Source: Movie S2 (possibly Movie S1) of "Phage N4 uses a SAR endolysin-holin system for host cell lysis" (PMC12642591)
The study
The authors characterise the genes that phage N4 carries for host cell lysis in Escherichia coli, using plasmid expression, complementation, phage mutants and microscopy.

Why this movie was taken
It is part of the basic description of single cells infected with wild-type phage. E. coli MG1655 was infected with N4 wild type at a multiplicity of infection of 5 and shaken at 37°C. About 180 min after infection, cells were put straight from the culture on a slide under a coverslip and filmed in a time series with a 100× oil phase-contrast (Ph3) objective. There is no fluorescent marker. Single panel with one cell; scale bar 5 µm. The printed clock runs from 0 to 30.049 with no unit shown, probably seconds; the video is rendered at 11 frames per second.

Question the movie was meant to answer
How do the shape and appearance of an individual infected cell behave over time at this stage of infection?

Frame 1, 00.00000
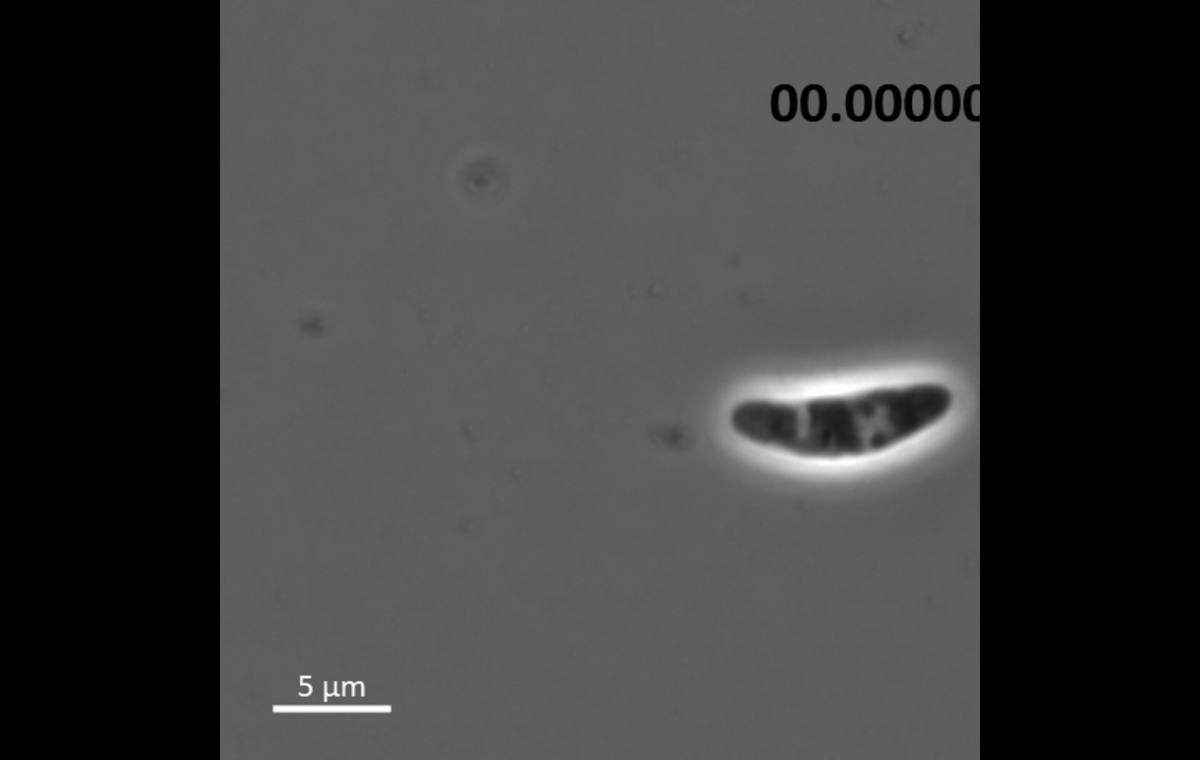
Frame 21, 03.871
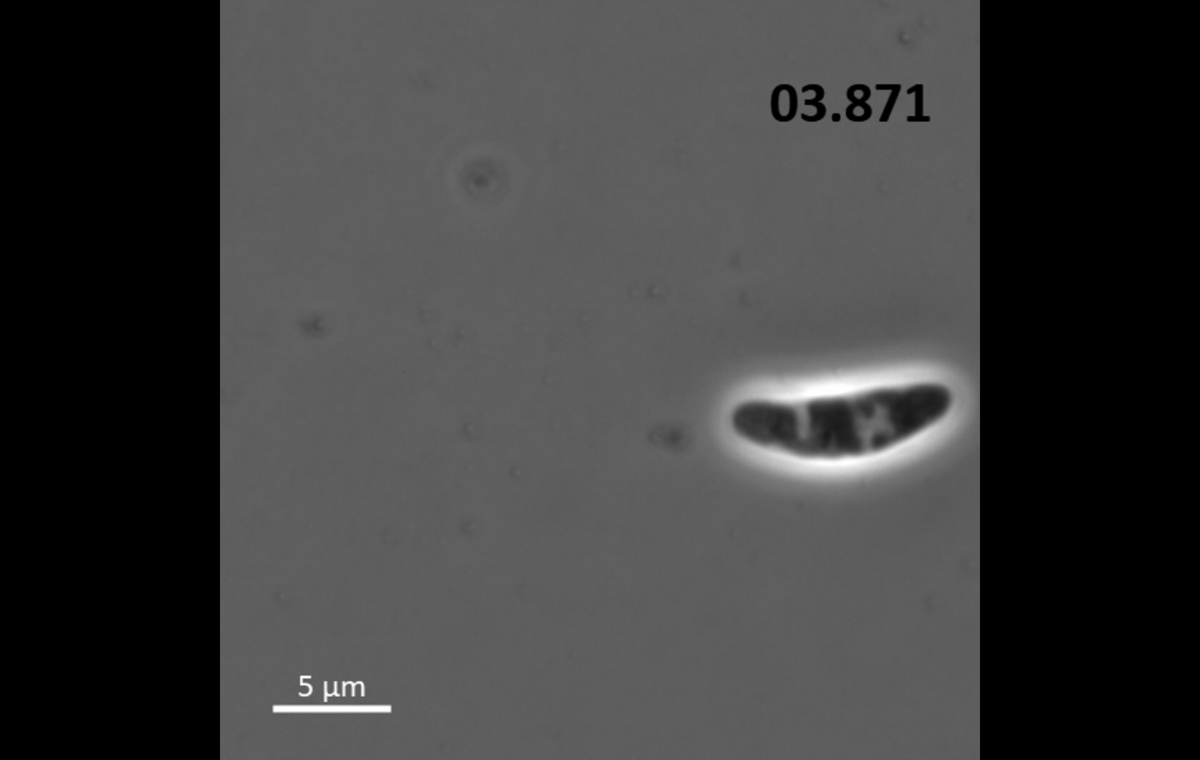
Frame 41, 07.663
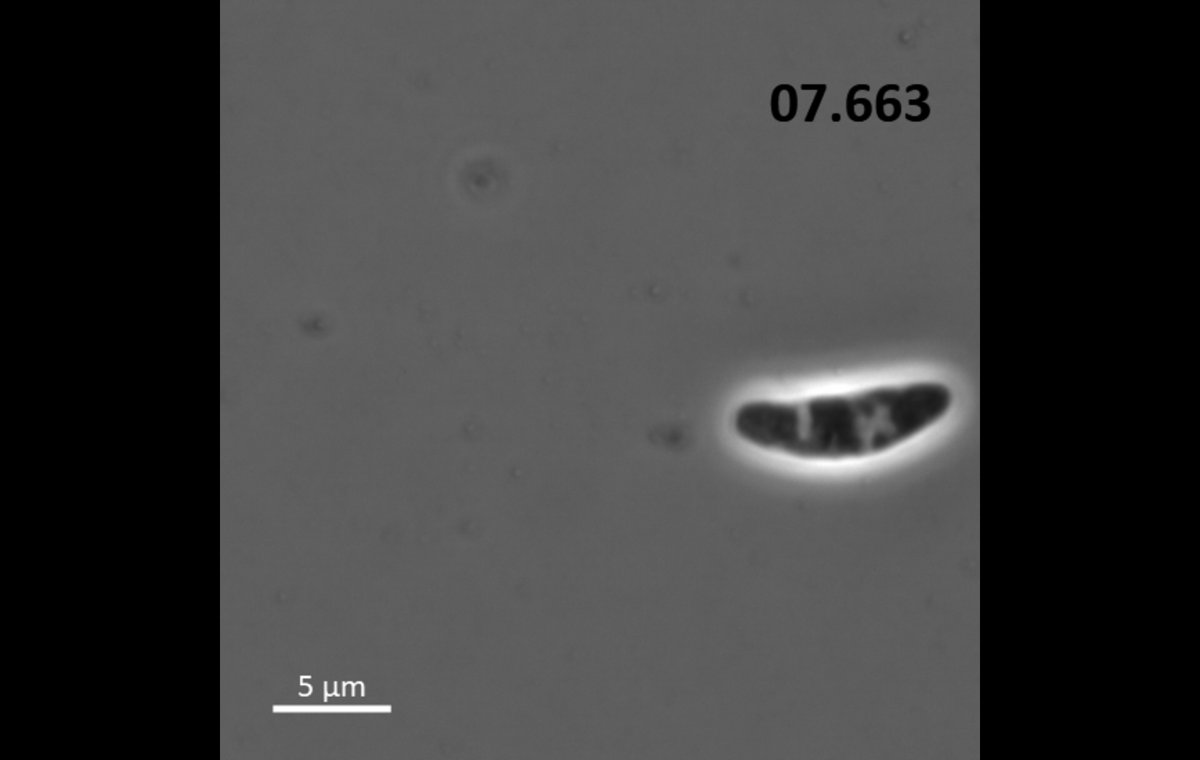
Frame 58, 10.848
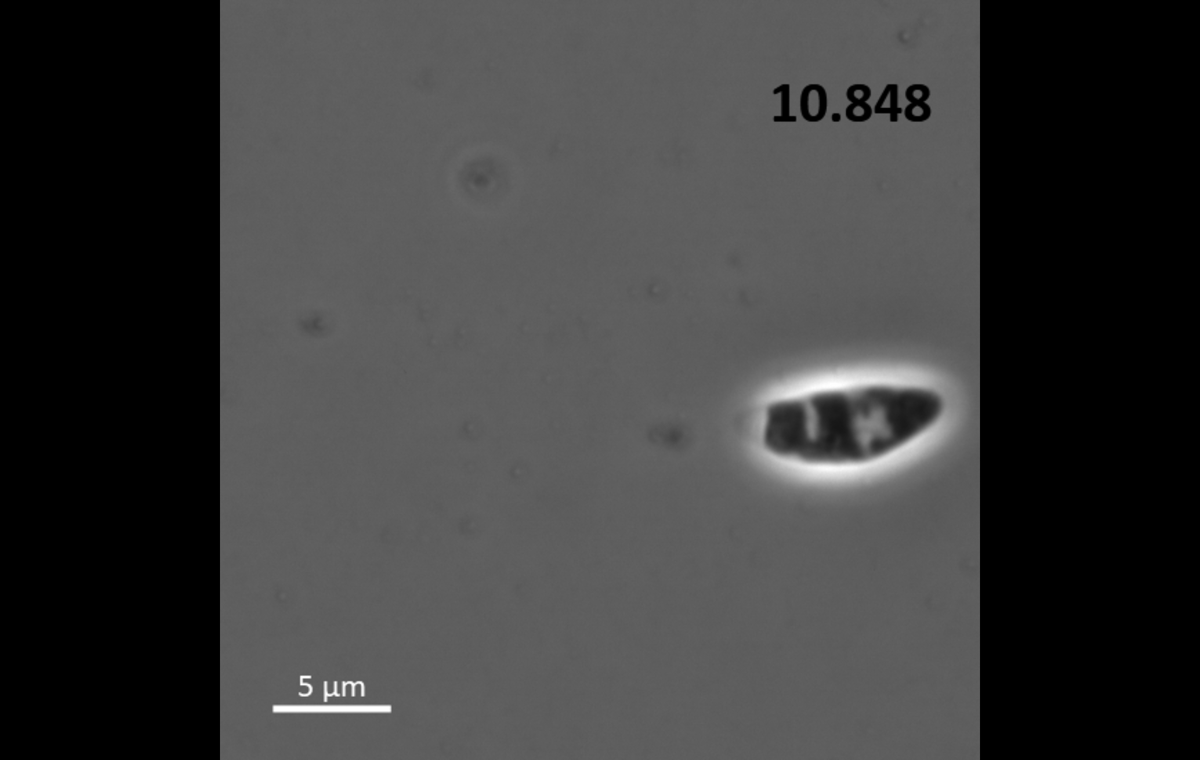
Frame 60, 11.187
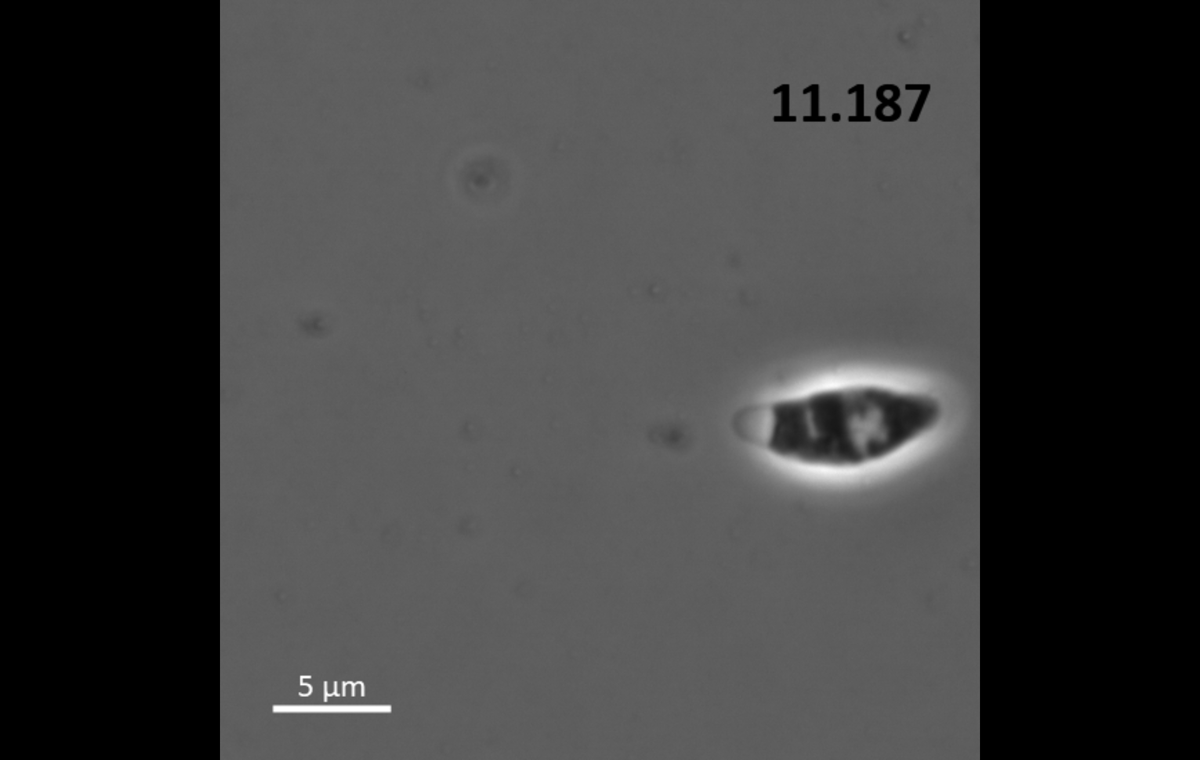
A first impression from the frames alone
Sharply bounded low-density zones persist for 11 clock units in the infected cytoplasm. Seen: a narrow transverse band and a broader branched patch keep their pattern through about 10 clock units of near-stillness and then travel with the cytoplasm. Established: free proteins diffuse across a micrometre in well under a second, so mere dilution would blur. Inference: they could be compact phage or host DNA, virion assembly zones excluding ribosomes, inner-membrane invaginations filled with periplasmic fluid, or cracks in a stiff cytoplasm. The background does not explain them.

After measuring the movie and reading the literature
Stable pale zones inside phage-infected bacteria before bursting
In all three phage N4-infected E. coli cells filmed late in infection, pale zones inside the cell keep their pattern for seconds, but no uninfected cell was filmed and the light microscope cannot say whether they hold DNA or fluid.

What cannot be tested comes first. No uninfected cell, DNA stain or membrane dye is in this material, so the content and cause of the pale zones stay open, and the reader's own refuting test cannot be run.

What is seen is solid. At frame 1 the infected cell already contains a transverse pale band about 0.65 µm wide and a branched patch about 1.5 µm wide. For 7.7 s the interior keeps a correlation of at least 0.987 with frame 1, with no repeated frames and a steady background. The clock is in seconds. When the left pole empties, the zones travel with the cytoplasm in a graded way. The second movie repeats it: pale zones occur in 3 of 3 cells, strongly in the two that lyse and more weakly in a neighbour that stays intact for 30 s. They do not by themselves announce lysis.

I tested whether pale zones resist shortening. In the main cell the band shortens 16% against 43% and 27% in the dark lobes beside it, and a synthetic control supports the method. But the right dark lobe shortens only 5%, less than the patch at 9%, so a general claim fails. In movie 1 one pale segment widens, with brightening and shear as confounders.

The argument that simple dilution would blur is sound, but it shows only that something keeps the zones apart. Nucleoids are phase-light and do this ordinarily. Against a plain nucleoid, zones in the lysing cells are about as bright as the medium or brighter; a simplified simulation needs roughly 70% or more of the index excess to be missing, while 10-30% is reported. That, and the opening to the cell margin, suits fluid-filled membrane bays. Against bays, in 1 of 2 lysis events the pale strip is continuous with a pale mass leaving the hole, and pale clouds last about 1 s in both, though halo can imitate this. DNA-rich zones (42%) and membrane bays (40%) are close to even.

The paper prints the zones in Fig 1A without discussing them in the passages read; Figs 3, 4 and 6 hold no cell images. The nearest known result is phase-light spots before lambda lysis. What is left as new is that broad, branched zones occur in late N4 infection: a new case of a known kind, of modest interest. Stained infected and uninfected cells, mounted the same way, would decide it.

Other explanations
1. Inner-membrane bays filled with periplasmic fluid (plasmolysis-like), about 40%, nearly equal. FOR: brightness near or above medium; zones open to the cell margin (side notches in movie 1); the emptied pole in the same cell is likewise pale and sharp; one pale segment widens during contraction; lambda-induced cells show phase-light spots likened to plasmolysis bays at holin rafts. AGAINST: continuity with the coherent expelled mass; branched patch unusual for bays; N4 has a pinholin, not a large-hole holin. Osmotic effect of the mount is uncontrolled.
2. Virion-rich zones without ribosomes, about 7%. FOR: ribosome-free viral DNA compartments in SPP1. AGAINST: capsids should be dense; about 3000 virions fill only a few percent of the cell (inference).
3. Cracks in a stiff cytoplasm, about 6%. FOR: band shortens less than its neighbours. AGAINST: none seen opening; present at frame 1 and in the intact cell.
4. Optical artefact alone, about 5%. AGAINST: no repeated frames, zones move with the cell, 3 of 3 cells. Halo still makes absolute density uncertain.

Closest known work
NEAREST: PMC10865782 (passages opened): lambda lysis in MG1655 lysogens; phase-light spots resembling plasmolysis bays appear with holin rafts before lysis, in 33 of 46 raft-forming cells. Same: pale areas inside E. coli before phage lysis. Differs: small spots, lambda holin, prophage induction; here broad, branched zones after about 180 min of N4 infection.
PMC11205073 (passages opened): nucleoids as phase-light bodies in E. coli. Same: pale, lasting zones. Differs: not infected, smaller index drop.
PMC13212656 (passages opened): ribosome-free SPP1 DNA compartment in B. subtilis by cryo-tomography. Differs: host, phage, method.
PMC12642591 (source, passages opened): shows the zones, does not discuss them in passages read.
LEFT AS NEW: only that such zones, broad and branched, occur in late N4 infection.

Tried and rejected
DROPPED: 'pale zones shorten less than dark cytoplasm' as a general claim. The right dark lobe shortens only 5%, less than the patch at 9%; only the band in one cell stands.
DROPPED: 'very pale zones mark cells about to lyse': 2 lysing against 1 intact cell, thickness and halo confounded.
DISCARDED: first phase simulation, wrong phase-plate sign, corrected; fixed-threshold patch width, replaced by half-max.
NOT USED: fixed-box band values after frame 46, when the band leaves the box, and mask areas that jump with the contour; 'max' values for movie 1 in a check, which include halo.
AGAINST THE READING: neighbour's correlation falls slightly, 0.998 to 0.958; zones too bright for an ordinary nucleoid.

